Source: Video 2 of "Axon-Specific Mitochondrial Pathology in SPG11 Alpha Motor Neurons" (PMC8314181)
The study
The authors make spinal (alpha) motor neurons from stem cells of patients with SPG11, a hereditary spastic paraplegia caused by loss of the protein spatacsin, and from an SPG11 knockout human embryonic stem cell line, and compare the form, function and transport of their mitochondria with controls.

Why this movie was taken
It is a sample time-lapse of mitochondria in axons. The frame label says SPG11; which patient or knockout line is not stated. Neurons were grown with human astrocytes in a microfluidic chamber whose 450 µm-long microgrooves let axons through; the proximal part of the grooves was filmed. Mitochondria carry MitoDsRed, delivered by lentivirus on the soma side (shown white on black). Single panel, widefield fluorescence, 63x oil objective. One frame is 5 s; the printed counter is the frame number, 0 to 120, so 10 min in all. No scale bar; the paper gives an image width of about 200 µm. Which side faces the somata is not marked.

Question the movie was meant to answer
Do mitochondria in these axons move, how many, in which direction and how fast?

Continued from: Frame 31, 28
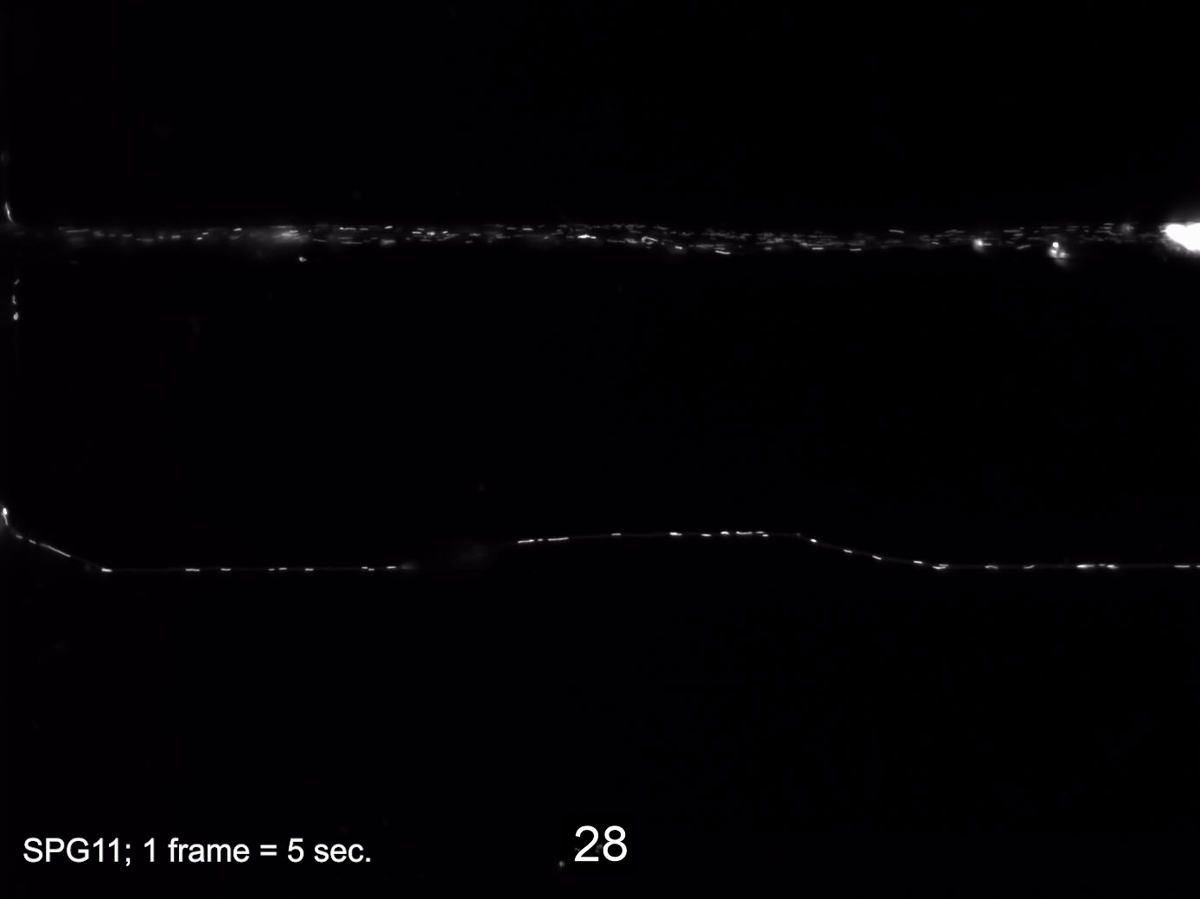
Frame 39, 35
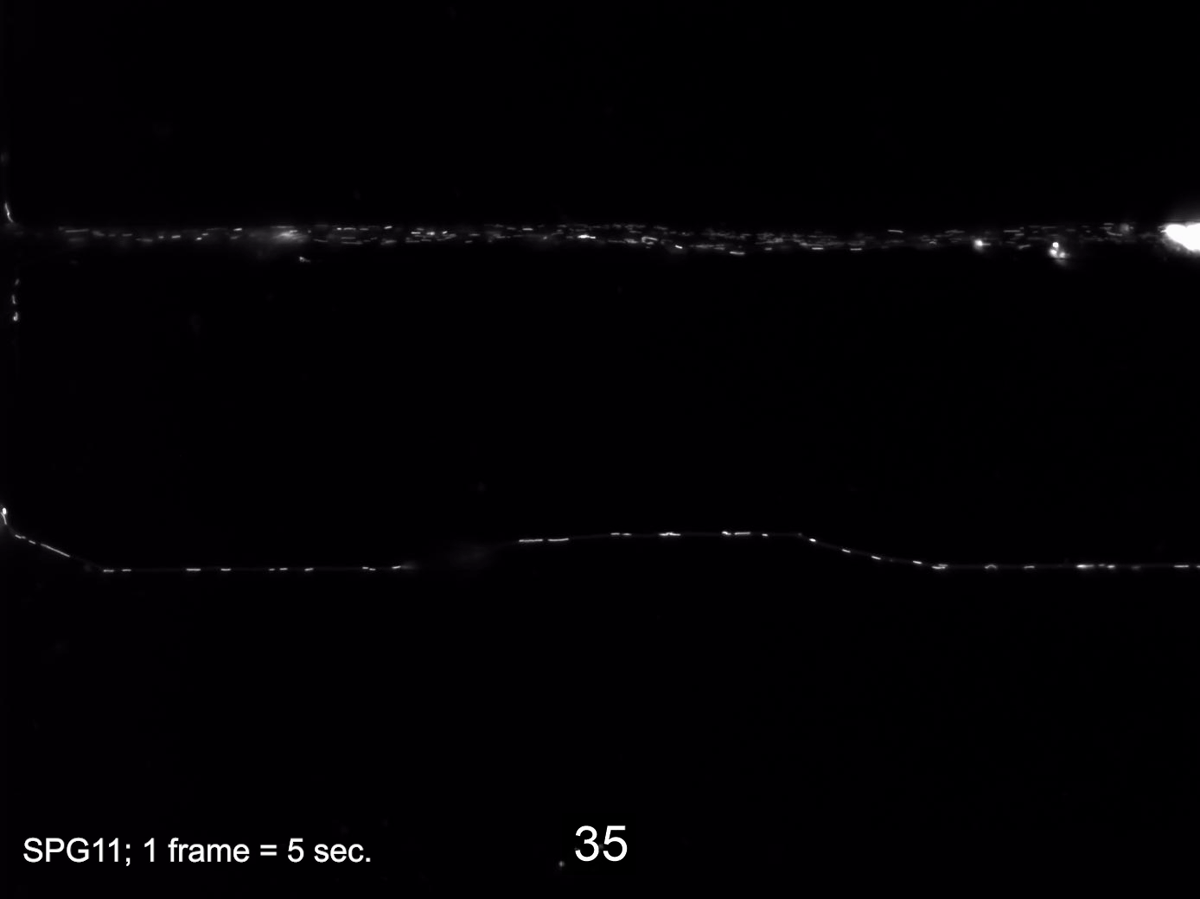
The smaller second traveller overtakes the larger first one. The first closes about 4 µm onto the next parked mitochondrion, overlaps it, and by the end only protrudes slightly on the side toward the edge where the axons turn in. The second comes up from behind, crosses three parked mitochondria and covers about 12 µm by the next-to-last frame. In the last step a mitochondrion stands about 6 µm beyond the place where the first waits. Its MitoDsRed signal matches the second traveller and is only about 60% of the first's, so this is best read as the second passing both the parked organelle and the first traveller. It has covered about 22 µm in 35 s (near 0.6 µm/s); the last 10 µm step looks faster than the motors need be, because frame timing is uneven. A departure of the first, with the second taking its place, is less likely.

Overtaking means the two organelles engage motors independently and that a usable track remains beside a waiting one.

In the opposite direction, the mitochondrion that slid onto the parked one at the entry bend emerges beyond it by about 3 µm, and the far mover leaves the cluster, gaining about 3–4 µm. Most others stay parked.

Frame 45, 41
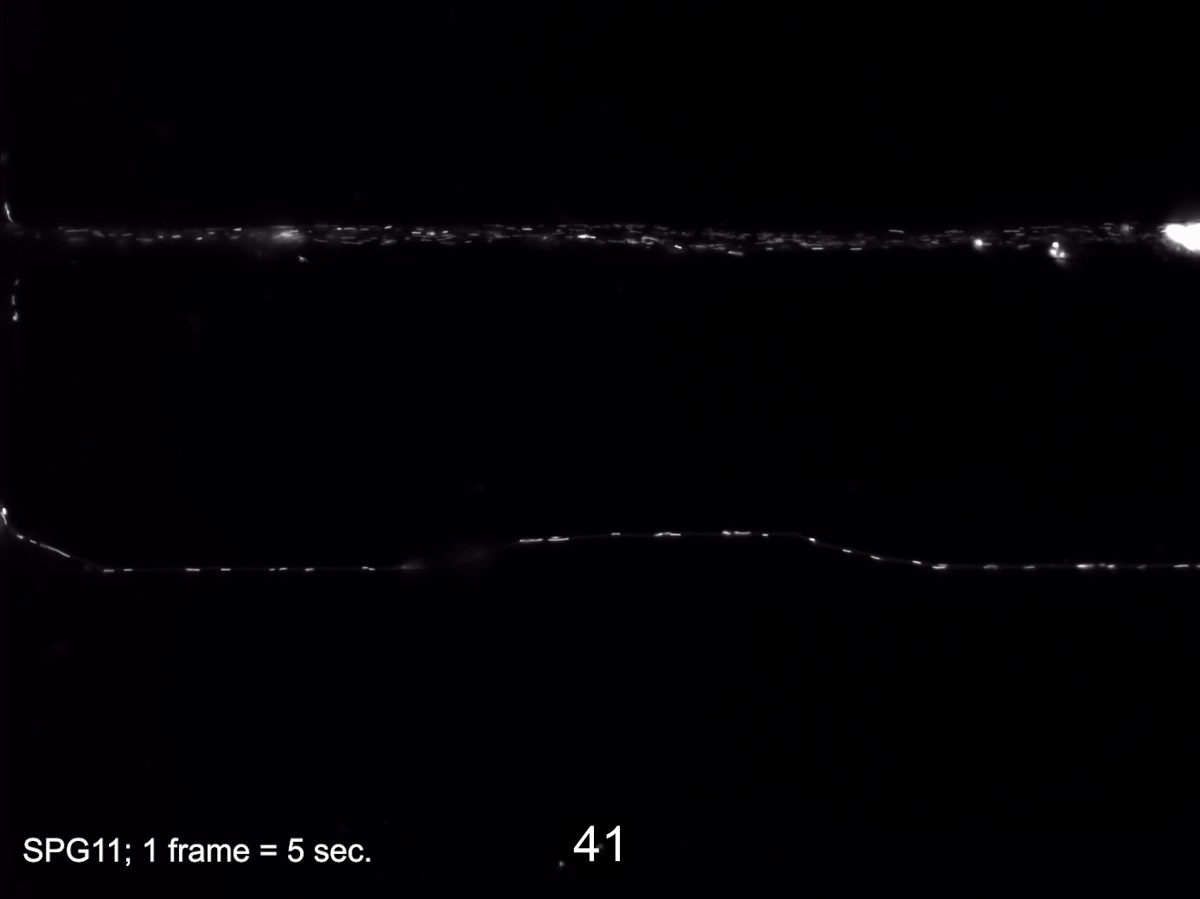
The second traveller now leads and keeps running toward the edge where the axons turn in. It draws onto the next parked mitochondrion and overlaps it for about 10 s, emerges on the far side and reaches the first of two long parked ones, about 11 µm in 30 s (near 0.4 µm/s). The parked one it crossed stays put. At the end it lies partly over the long mitochondrion, still distinguishable as a brighter stretch, which suggests passing and not fusion so far.

The first traveller, larger and brighter, stays behind against the mitochondrion where it stopped, creeping only about 1 µm toward the edge. The two therefore differ in motor engagement within one short stretch of axon.

In the opposite direction, the near mover creeps 1–2 µm into the out-of-focus stretch, where its MitoDsRed signal blurs, so its later path is uncertain. The far mover drifts about 1 µm beyond the cluster, and the one past the entry bend holds. Most others stay parked.

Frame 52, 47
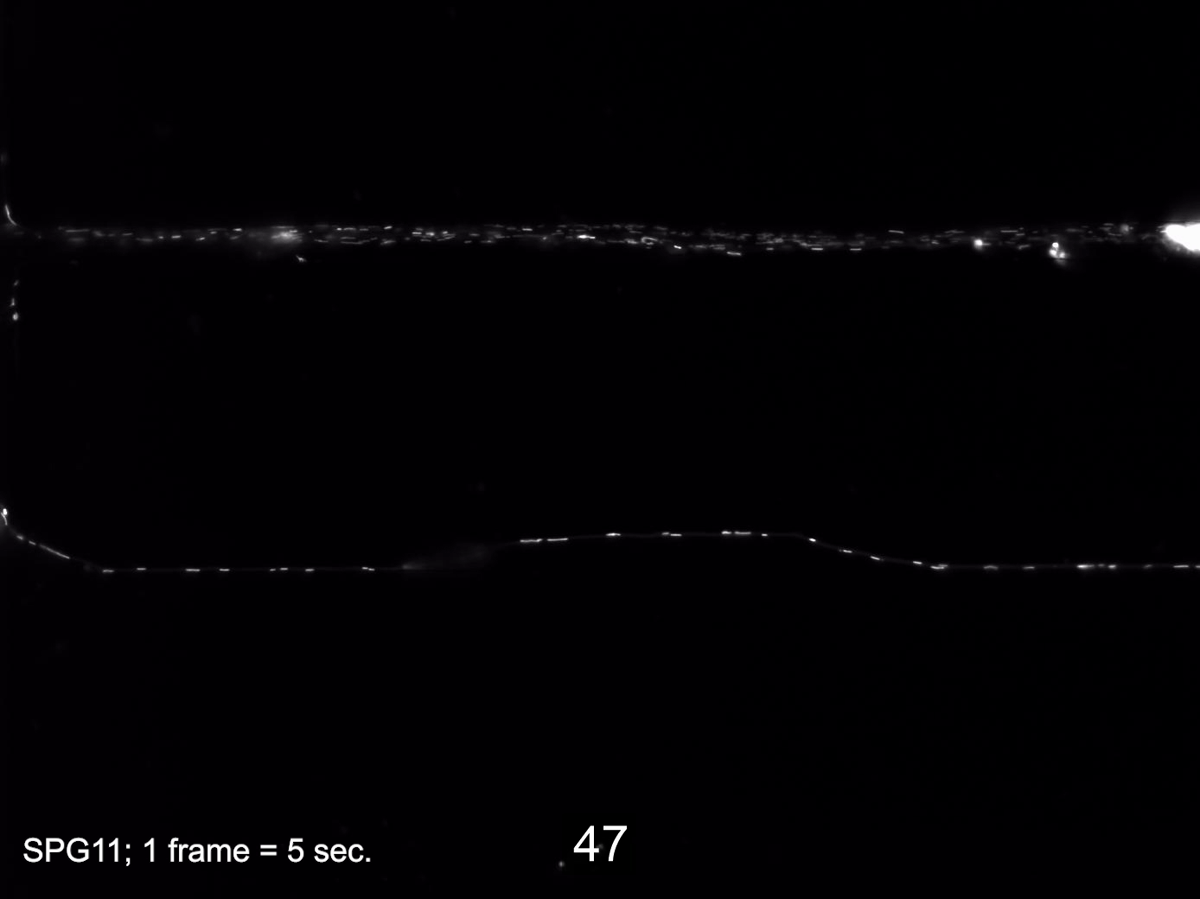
Both travellers toward the turning edge run again, the smaller second one in the lead. It threads past both long parked mitochondria: it bridges the gap between them, comes out beyond the nearer-edge one and covers about 6–7 µm in 10 s. It then enters the out-of-focus stretch, where a faint blur still moves on toward the edge. Both long mitochondria keep their place and shape, so it passed them on a usable track and did not lastingly fuse.

Behind it, the larger first traveller ends its wait. It leaves the parked mitochondrion, moves about 2 µm into the open and then another 5 µm onto the next parked one. That signal stays brighter for the last 10 s, which fits overlap, docking or possible fusion.

In the opposite direction, the mover past the entry bend now stands about 5 µm beyond the parked one there, having crept about 2 µm. The far mover gains about 1 µm, and a small, dim mitochondrion near the far bend moves about 4–5 µm the same way and stops against a parked one. Most others stay parked.

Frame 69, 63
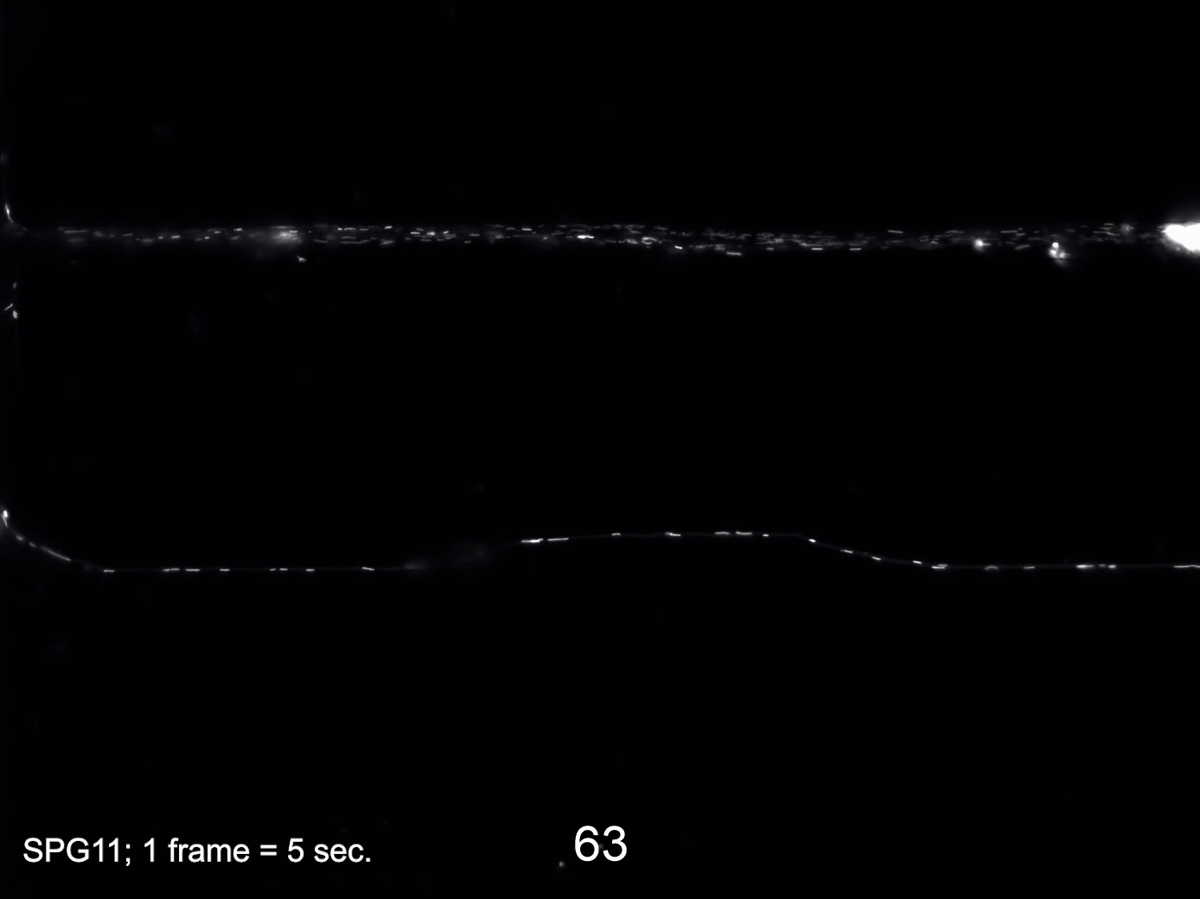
The axon carries the second traveller about 45 µm toward the edge where the axons turn in, its mean speed near 0.55 µm/s over 80 s. It comes out of the out-of-focus stretch at the pace at which its blur entered, so this is very probably the same organelle. It then passes the close pair beyond that stretch and four more parked mitochondria, all of which stay. Near the entry it meets the opposite-direction mover, which has crept about 5 µm away from the edge. For 10 s the two overlap in one brighter signal, then separate, so identities there are uncertain.

The first traveller clears the mitochondrion where it seemed docked, leaving it dimmer, which favours overlap over lasting fusion. It covers about 12 µm onto the two long mitochondria, brightening first the farther and then the nearer-edge one.

The far opposite-direction mover also advances. It runs about 5 µm onto the parked mitochondrion near the far end of the visible axon and bridges the gap beyond it. Most others stay parked.

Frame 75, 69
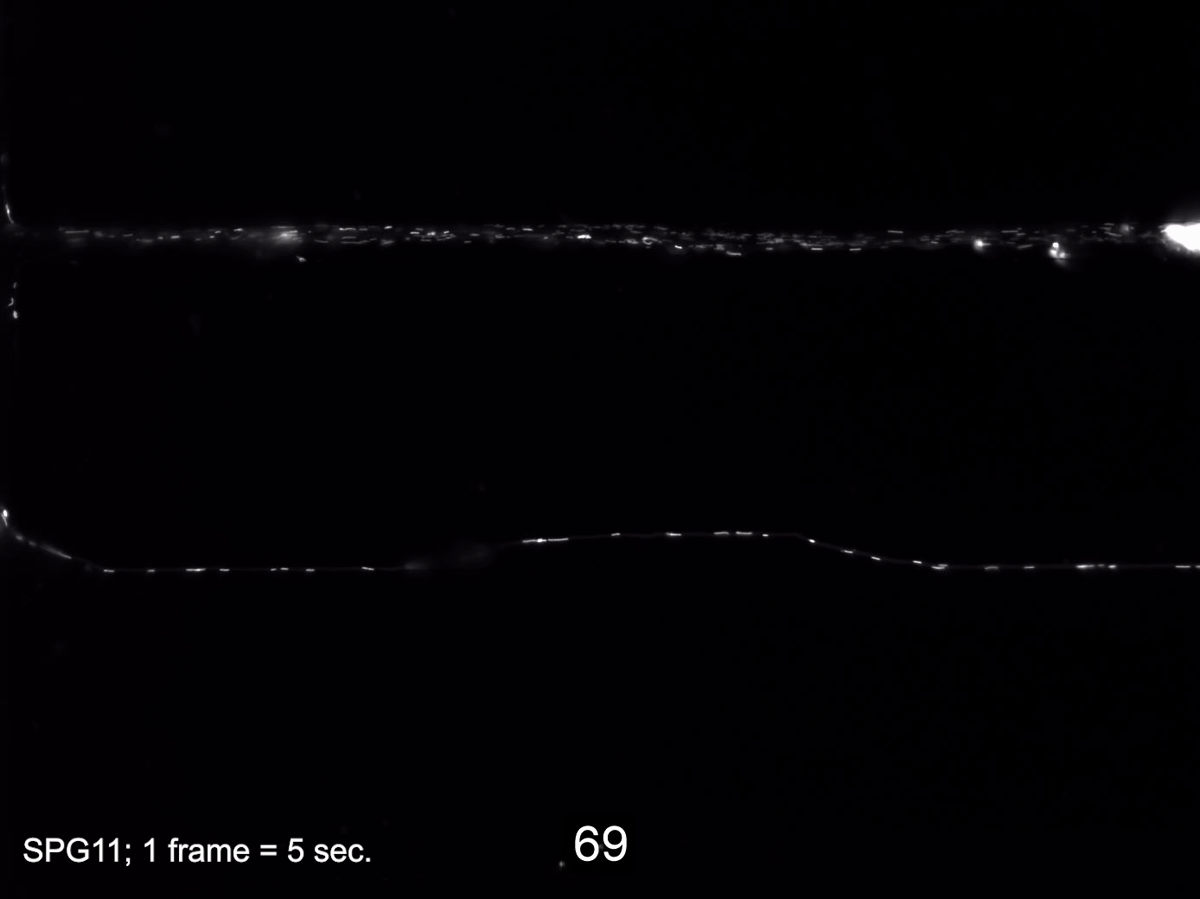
The axon's first traveller is now in a long pause. Its extra MitoDsRed signal stays on the nearer-edge of the two long parked mitochondria for all 30 s, shifting by only about 1 µm, and nothing clearly emerges beyond it. It is probably held by a local anchor or by disengaged motors; fusion is possible, but earlier waits of this kind ended in passing.

Nearer the edge, the doubled signal has resolved. Its place is now empty: one mitochondrion stands about 4–5 µm closer to the edge, while the parked neighbour on the other side has become brighter and longer, as another moved about 3 µm onto it. This is best explained by the second traveller and the opposite-direction mover meeting and going on their separate ways. Their MitoDsRed signals are too alike to tell them apart, so an exchange or a rebound is not excluded.

At the far end, the signal bridging the last two visible mitochondria disappears, so the far opposite-direction mover has probably left the view. Most others stay parked.

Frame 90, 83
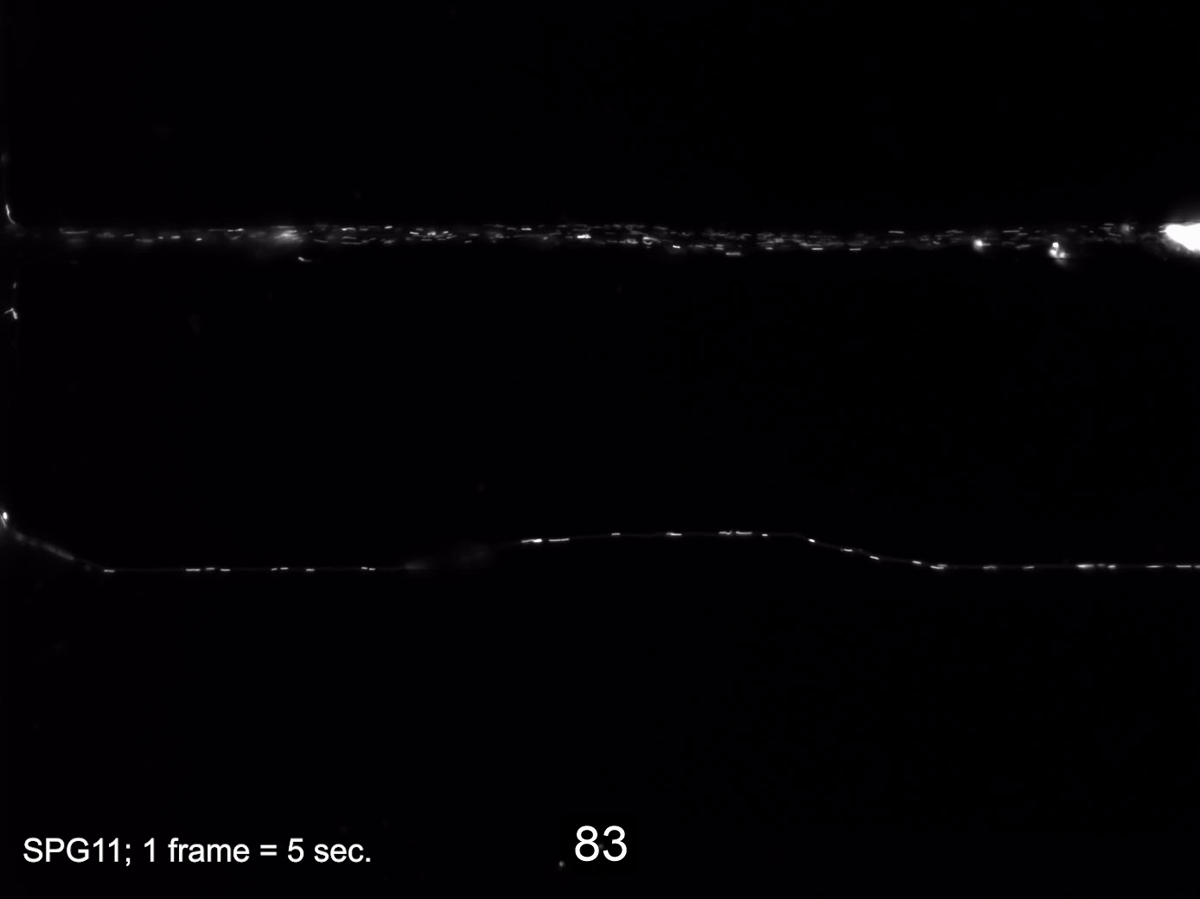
The axon carries the second traveller right up to the turning edge. In one step it covers about 5 µm to reach the mitochondrion parked at the entry bend, crosses it, and stands just beyond on the sloping segment within another 15 s. It then runs up that segment and fades into the blur at the edge itself, about 23 µm in 40 s in all. The parked ones stay unchanged, so passing again fits better than fusion.

The opposite-direction mover from the entry makes slow progress. The brightened signal it had joined resolves into two adjacent mitochondria, and it gains about 2 µm, which favours overlap over complete fusion. The first traveller still waits on the nearer-edge long mitochondrion, about 2 min in all, so this is now a lengthy stall, probably an anchor or disengaged motors.

At the far end of the lower groove, a third, longer and brighter mitochondrion enters and moves about 2 µm toward the turning edge, then slips back more than 1 µm. It stands about 5 µm from its parked neighbour, so it is a mover that has not yet committed to a run. Most others stay parked.

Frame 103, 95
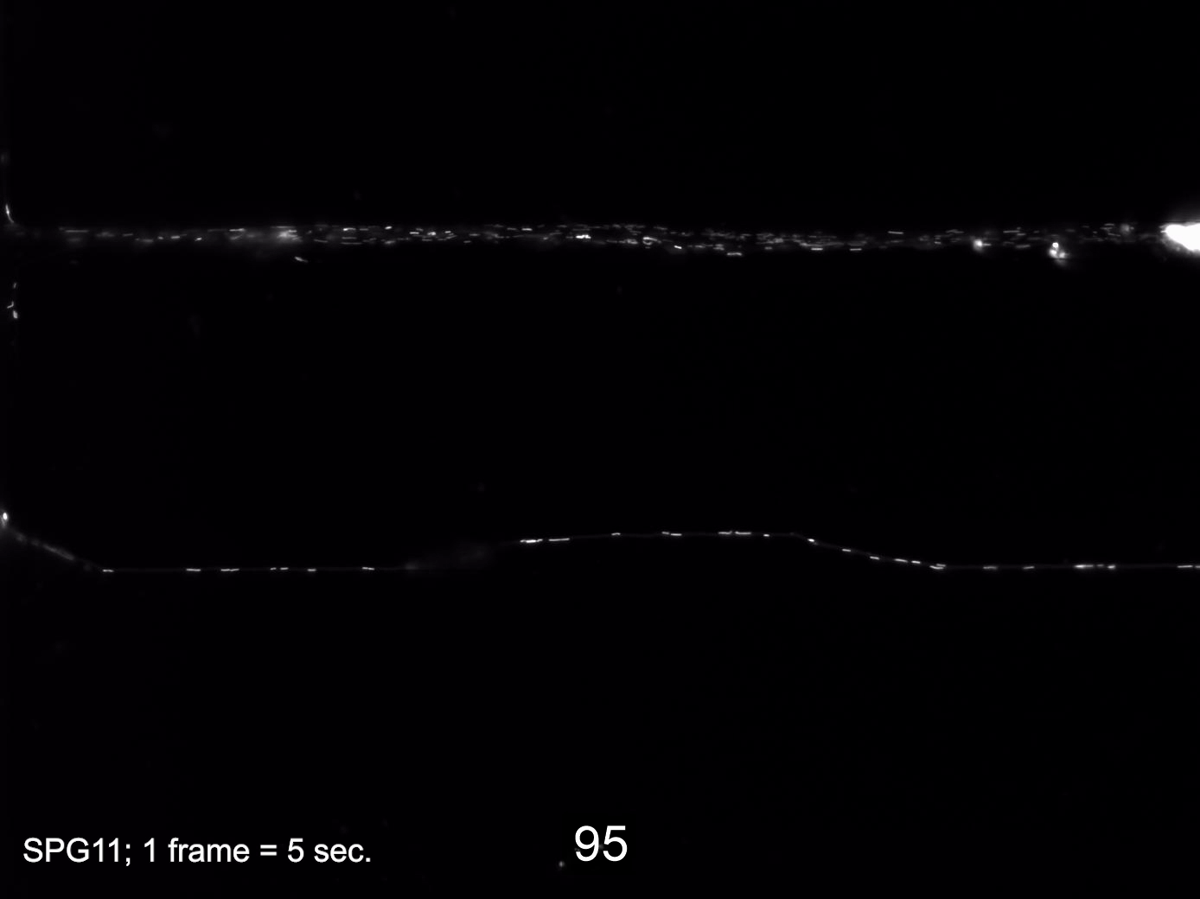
The axon now sends the third mitochondrion toward the turning edge. It covers roughly 42 µm in 60 s, averaging about 0.7 µm/s, the fastest sustained run so far. It crosses the far cluster and two more parked mitochondria in the first half minute, slows before the bend, moves across the side-by-side pair, and emerges beyond the next parked one by the end. Every parked one it crosses stays, so its motors probably remain engaged along a usable track. The neighbouring organelles' immobility therefore reflects local anchoring or idle motors, not a general block.

The first traveller is still stalled on the nearer-edge long mitochondrion, now for nearly 3 min, so anchoring or fusion is harder to dismiss.

Near the entry, the opposite-direction mover gains 2–4 µm more away from the edge, onto and then slightly past its neighbour. With its crawl since the start it has gone about 30 µm from the sloping segment, far slower than the travellers. Near the descending stretch, a small, dim mitochondrion runs about 7 µm toward the edge. Most others stay parked.

